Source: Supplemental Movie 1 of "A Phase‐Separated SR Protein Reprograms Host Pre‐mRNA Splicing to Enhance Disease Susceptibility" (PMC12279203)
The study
The authors ask what SR30, a serine/arginine-rich RNA splicing protein of tomato, does in plant immunity against Phytophthora pathogens, and examine where the protein sits in the cell and how it behaves there.

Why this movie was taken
It is part of the basic description of the protein in living cells. GFP-tagged SR30 (green) is expressed in leaf epidermal cells of Nicotiana benthamiana, where it appears in bright nuclear spots that the authors call nuclear condensates. This is a FRAP (fluorescence recovery after photobleaching) experiment: a chosen spot is bleached with the 488 nm laser (50% intensity, 50 iterations) and filming continues. Green intensity reports the amount of unbleached GFP-SR30. Single panel, one nucleus, confocal microscope with a 63x water objective. The white arrow is drawn on and marks the spot chosen for bleaching. No clock or scale bar is visible in the frames seen; the frame interval is not stated.

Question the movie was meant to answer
What happens to GFP-SR30 fluorescence at the targeted spot, and elsewhere in the nucleus, over the course of the bleaching experiment?

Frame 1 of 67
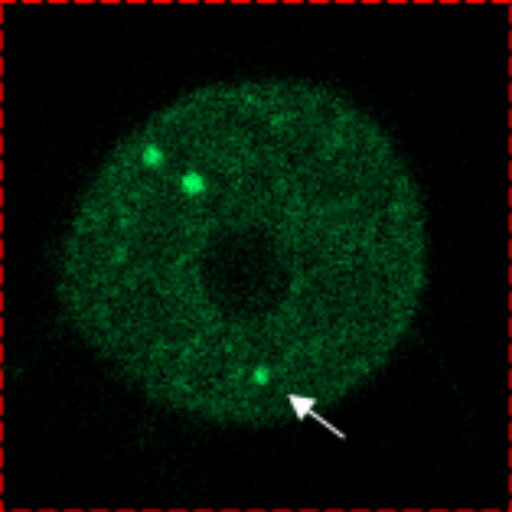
GFP-SR30 fills the nucleus of this leaf epidermal cell in two visible pools: a dilute one spread through the nucleoplasm and a concentrated one in three compact condensates. Two condensates lie near each other on one side of the nucleolus. The third, smaller one, beside the arrow on the far side, is the bleaching target. The large round region almost empty of signal is most likely the nucleolus, where ribosomal RNA is made and from which SR30 is largely excluded. Fainter grains in the nucleoplasm may be smaller assemblies, though noise contributes. Hardly any signal lies outside the nucleus, so at steady state SR30 is overwhelmingly nuclear.

SR proteins bind pre-mRNA through RNA-recognition motifs and contact other splicing factors through arginine/serine-rich tails. In other cells they gather in speckles and shuttle to sites of transcription, with tail phosphorylation helping to control release.

Bleaching will destroy GFP fluorescence in the target without necessarily removing the protein. Any return of signal would then require unbleached GFP-SR30 to enter from the nucleoplasm, while a lasting dark spot would suggest tightly held molecules or a depleted supply. The target is still bright, so this appears to be the pre-bleach state, with the other two condensates serving as unbleached references.

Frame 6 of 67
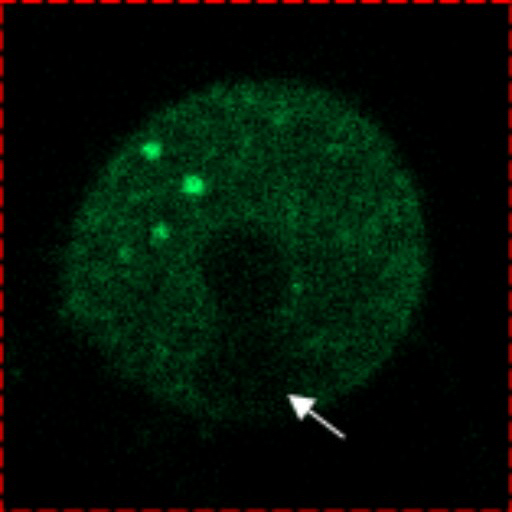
The laser has now destroyed GFP fluorescence in the target condensate, after five frames in which all three condensates held their places and brightness with only slight jitter. The loss falls between two consecutive frames, and the spot is indistinguishable from its surroundings. A faint grain next to the target, recurrent before the bleach, is erased with it. SR30 itself has probably not left, since bleaching only makes it invisible.

The dark zone is much wider than the condensate. It takes in the nucleoplasm between nucleolus and nuclear edge, blurs the nucleolar border, and grades off from a loss of nearly 80% beside the target to a few percent at the far side. The nucleus as a whole loses about a sixth of its signal. Dilute GFP-SR30 probably diffused through the beam during the 50 iterations, although a broad bleach region would look similar. The two reference condensates stay bright.

A new spot has appeared near the reference condensates. It may have drifted into the optical section during the bleaching pause; assembly from the dilute pool is possible but cannot be shown here. Fainter grains farther out in the nucleoplasm and at the nucleolar edge were already at those sites before the bleach.

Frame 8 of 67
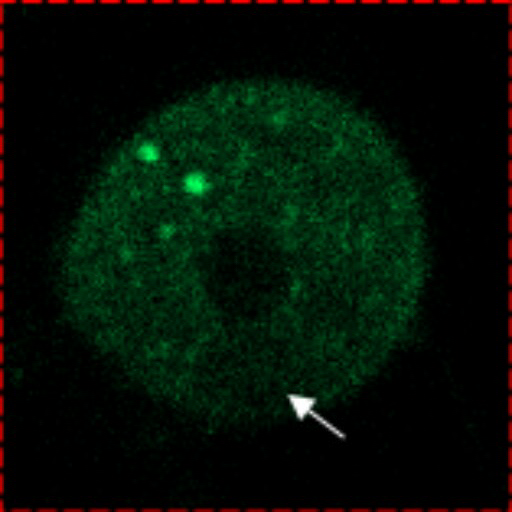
Unbleached GFP-SR30 is already moving back into the bleached nucleoplasm, so much of the dilute pool is mobile. Within two frames the dark zone between nucleolus and nuclear edge has partly filled in, and the nucleolar border facing the target is visible again, though this zone remains dimmer than the rest. Refilling is probably by diffusion, slowed by brief binding to RNA and other splicing factors; without a frame interval, no rate can be given.

The target condensate has not returned as a distinct spot. Its SR30 may exchange more slowly than the dilute pool, or the condensate may have shifted out of the section, and it is too early to choose.

The two reference condensates stay bright and nearly in place. The small spot beside them appears closer to one, then farther away and dimmer, without merging. If it is one body, it is more mobile than its large neighbours, which supports drift through the optical section over new assembly.

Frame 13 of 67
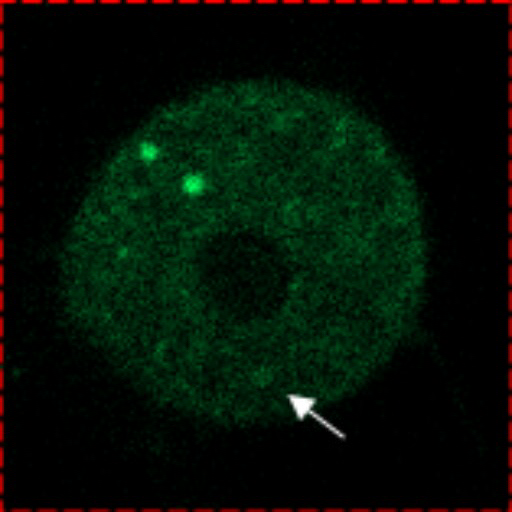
The target condensate is beginning to regain fluorescence, which suggests that SR30 inside it exchanges with the nucleoplasm. A faint grain appears beside the arrow around frame 9 and stays in nearly the same place through frame 13, so it is unlikely to be noise. Since the bleach made the old molecules invisible, the signal probably comes from unbleached GFP-SR30 entering a condensate that survived; a condensate moving back into focus could add to it. The spot stands out by only about 30% of its pre-bleach contrast.

The dilute pool is still mixing. Nucleoplasm around the target has risen to about two thirds of the distant level, while the distant nucleoplasm has fallen by about a tenth, as expected if bleached and unbleached SR30 are changing places across the nucleus. The nucleolar border is clear all round. The condensate began to refill a few frames after the nucleoplasm; binding could delay it, but visible protein is also still scarce beside it.

The small mobile spot moves next to a fainter, stationary one, then is lost by frame 10. The remaining spot does not brighten, so exit from the optical section is likelier than fusion.

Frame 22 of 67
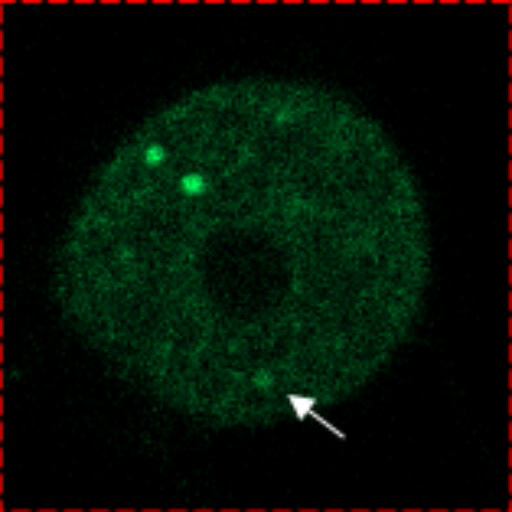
The target condensate keeps regaining GFP-SR30, but slowly. The grain beside the arrow flickers from frame to frame, yet it is present throughout and reaches a little under half of its pre-bleach contrast by frame 22. Its fixed position argues that the condensate survived the bleach as a structure, with unbleached SR30 probably replacing bleached molecules at existing binding sites.

The surrounding nucleoplasm is still filling: it has climbed from about two thirds to a little over four fifths of the distant level. The condensate and its surroundings are rising together, so supply of visible protein by diffusion may set much of the pace, and slow release inside the condensate need not be the main limit. A tightly held fraction or a slight focus shift could also keep the spot dim.

The distant nucleoplasm has lost about 15% of its pre-bleach signal and the references have dimmed by roughly a tenth, although the summed nuclear signal has not fallen since the bleach. Imaging itself is therefore bleaching little, and the bleached molecules are probably spreading through the nucleus and into the other condensates. The two references remain separate.

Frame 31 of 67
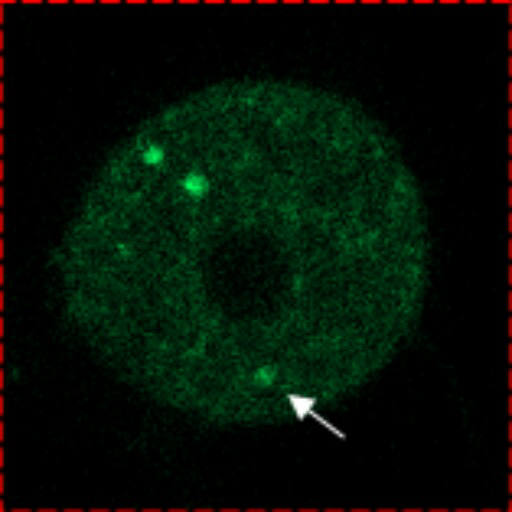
The target condensate is still gaining visible GFP-SR30, and it now stands out clearly from the nucleoplasm in every frame. It does so at the same site, a compact spot still dimmer than either reference, with about 55% of its pre-bleach contrast. The nucleoplasm around it is also still brightening and has reached about nine tenths of the distant level, so the gain most likely reflects unbleached SR30 arriving by diffusion and binding in the condensate as bleached copies leave. A small focus shift could contribute, but the references show no matching gain.

A small second spot is now recognisable next to the target, on the side away from the arrow, where a faint grain lay before the bleach. It is probably the same small SR30 assembly refilling in place.

The references stay separate and bright. Both keep their positions relative to the nucleolus, as if held by chromatin or a nuclear scaffold, although nothing here labels either.

A faint grain at the nucleolar edge and another in the nucleoplasm recur in nearly fixed places, so some of the small grains are probably real SR30 assemblies rather than noise.

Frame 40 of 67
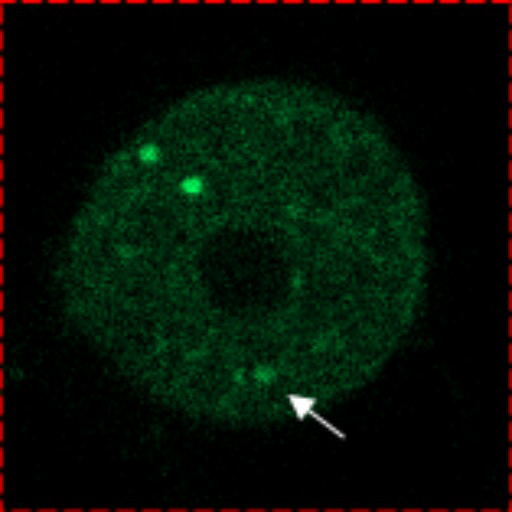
The target condensate's recovery is slowing toward a plateau. It stays distinct and in place beside the arrow and gains only slightly on average since frame 31, little more than its flicker, still short of both the references and its own pre-bleach level. The surrounding nucleoplasm has slowed too, at about 95% of the distant level. Bleached and unbleached SR30 are therefore nearing an even mix across the nucleus. GFP lost in the bleach lowers the level that any part can regain, and tightly held SR30 or a focus shift may add to the target's shortfall.

The small second spot next to the target, on the side away from the arrow, is visible in most frames. It sits where a faint grain lay before the bleach, so it is probably a lasting small SR30 assembly that has refilled in place. Nothing shows it splitting from the target.

The references and the grain at the nucleolar edge persist in place, supporting stable anchoring.

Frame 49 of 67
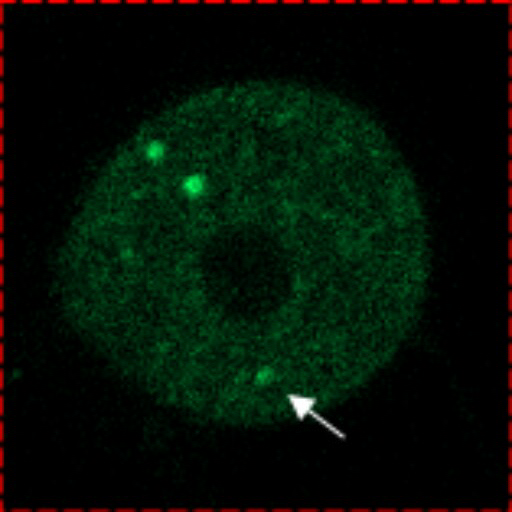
GFP-SR30 in the target condensate is now on a plateau: the spot remains compact and in place through frame 49, and any change is no larger than its flicker. It is still dimmer than the references. The nucleoplasm around it has now levelled with the rest of the nucleus, both at a little over four fifths of their pre-bleach brightness, which matches the share of nuclear GFP that survived the laser. Exchange has therefore probably come close to a balance across the nucleus, in which molecules can keep entering and leaving the condensate without changing the total. The target remains at about two thirds of its pre-bleach contrast, lower than this shared loss explains; a tightly held bleached fraction or a focus shift may account for the rest.

The small companion spot persists beside the target in most frames, flickering but in place, and neither merges with it nor moves away. It behaves as a small, separate SR30 assembly.

The references remain separate, and the grains at the nucleolar edge and in the nucleoplasm recur at their sites.

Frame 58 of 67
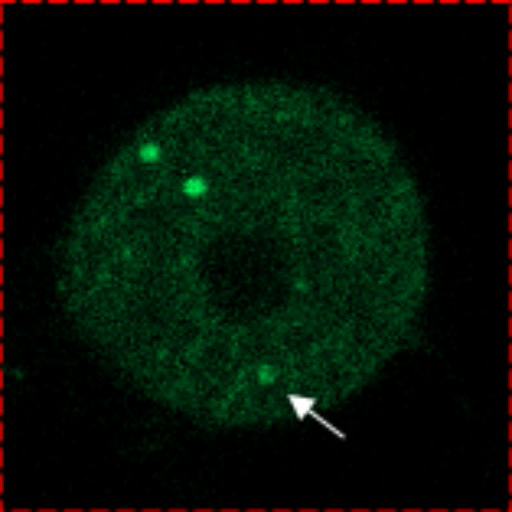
GFP-SR30 in the target condensate remains on its plateau. The spot persists at the same site and is no brighter at frame 58 than at frame 49, still dimmer than the two references. With the nucleoplasm also level, no net exchange is visible, although this cannot separate a tightly held bleached fraction from a focus shift as the cause of the remaining shortfall. The companion spot persists beside the target, faint but at its own site.

The grain at the nucleolar edge is a little more distinct and present in every frame, so it is probably a small, anchored SR30 assembly. It could lie at a perinucleolar body, but nothing here identifies one.

The outer reference drifts slightly away from its neighbour, by less than its own width, as expected if surrounding chromatin confines it loosely. The condensates neither fuse nor divide. The references are somewhat dimmer than before the bleach, while the summed nuclear signal stays flat, which fits exchange with a pool that now contains bleached SR30 better than bleaching by imaging.

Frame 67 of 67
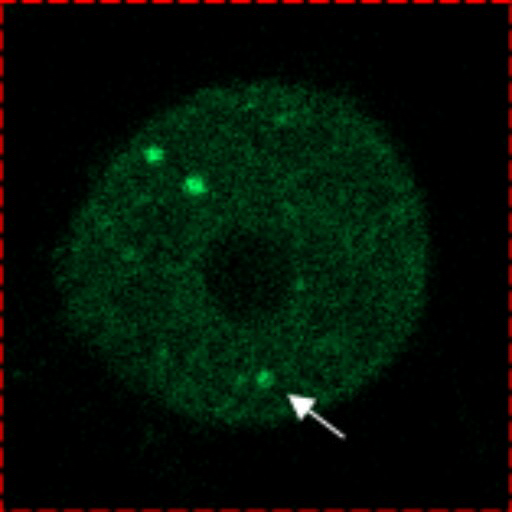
GFP-SR30 in the target condensate ends near its plateau. The spot holds its site and looks slightly sharper and brighter in frame 67, but one frame of gain is within its usual flicker, and it is still dimmer than the references. The companion spot is still present beside it. The outer reference moves slightly back toward its neighbour without touching it, so its earlier drift was probably confined wandering.

Over the whole movie, the dilute pool mixed across the nucleus over about 40 frames, and the condensate refilled in place almost in step with the nucleoplasm around it after a delay of a few frames. SR30 therefore probably exchanges between nucleoplasm and a lasting condensate, with supply by diffusion setting much of the observed pace. Allowing for the sixth of nuclear GFP lost to the bleach, the target regains roughly three quarters of its contrast, so a minority may be held tightly or out of focus. For comparison, the Arabidopsis splicing protein U1-70K is about 90% mobile in nucleoplasm and 74% in speckles (PMC2278372). Recovery alone cannot show that the condensate is liquid, and no clear fusion was seen. A rate would need the frame interval.

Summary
GFP-SR30 occupies the nucleus as a dilute nucleoplasmic pool and a few bright condensates, and is largely excluded from the probable nucleolus. In frames 1–5 all three main condensates hold steady. Between frames 5 and 6 the laser destroys GFP fluorescence in the target condensate and in a wide, graded zone of nucleoplasm around it, removing about a sixth of the nuclear signal. The total then stays flat to frame 67, so what follows is redistribution, with little bleaching by imaging. Unbleached GFP-SR30 re-enters the dark nucleoplasm, which reaches about two thirds of the distant level by frame 13 and levels with it around frames 41–49, while the distant nucleoplasm falls by almost a fifth. The target reappears as a faint grain from about frame 9, rises almost in step with its surroundings and is near a plateau by about frame 40, at roughly 60–65% of its pre-bleach contrast. SR30 therefore probably moves through the whole nucleus and exchanges with a condensate that survives as a structure. The two reference condensates stay separate and nearly in place, and dim by about 15%. Times are frame numbers, since the interval is unknown.

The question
The targeted condensate loses its GFP-SR30 fluorescence (frame 6), then regains part of it at the same site (from about frame 9 to frame 40) and stays on a plateau. Elsewhere, the nearby nucleoplasm darkens and refills over about 40 frames, while the distant nucleoplasm and the unbleached condensates gradually dim, as expected if bleached SR30 spreads through the nucleus and enters them.

The movie answers the question clearly in qualitative terms. Exchange with the nucleoplasm is the likely cause, though a focus shift could contribute. Allowing for the GFP lost to the bleach, the target regains roughly three quarters of its contrast. This is an estimate from displayed brightness in one nucleus; a half-time needs the frame interval. Recovery alone does not prove a liquid state.

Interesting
1. The target condensate starts refilling a few frames after its nucleoplasm but then follows it closely, with similar time constants (about 10 and 9 frames). Diffusive supply, more than release inside the condensate, may set the observed pace. Moderately sure, because the bleached zone was so wide. Test: bleach only the condensate with a short pulse, beside free GFP and SR30 lacking its RNA-binding or arginine/serine-rich region, tracking focus with z-stacks.

2. The two neighbouring condensates wander by less than their own width and never fuse, and the target returns in place. Chromatin or active genes may tether them. In the paper's other movie a two-lobed GFP-SR30 body rounds up into one while dimming, so condensates that touch may be able to fuse. Sure of the confinement, unsure of the cause. Test: longer 3D tracking with labelled chromatin and nascent RNA.

3. Small SR30 spots behave differently. A grain at the nucleolar edge is present from the start and becomes more distinct late, and one beside the target is bleached and refills at its own site; another spot moves near the references and is lost by frame 10. The first two may be anchored assemblies and the last a freely moving one. Fairly sure that the fixed grains are real, less sure of the moving one, given drift through focus. Test: fast z-stacks with Cajal-body (coilin) and speckle markers.

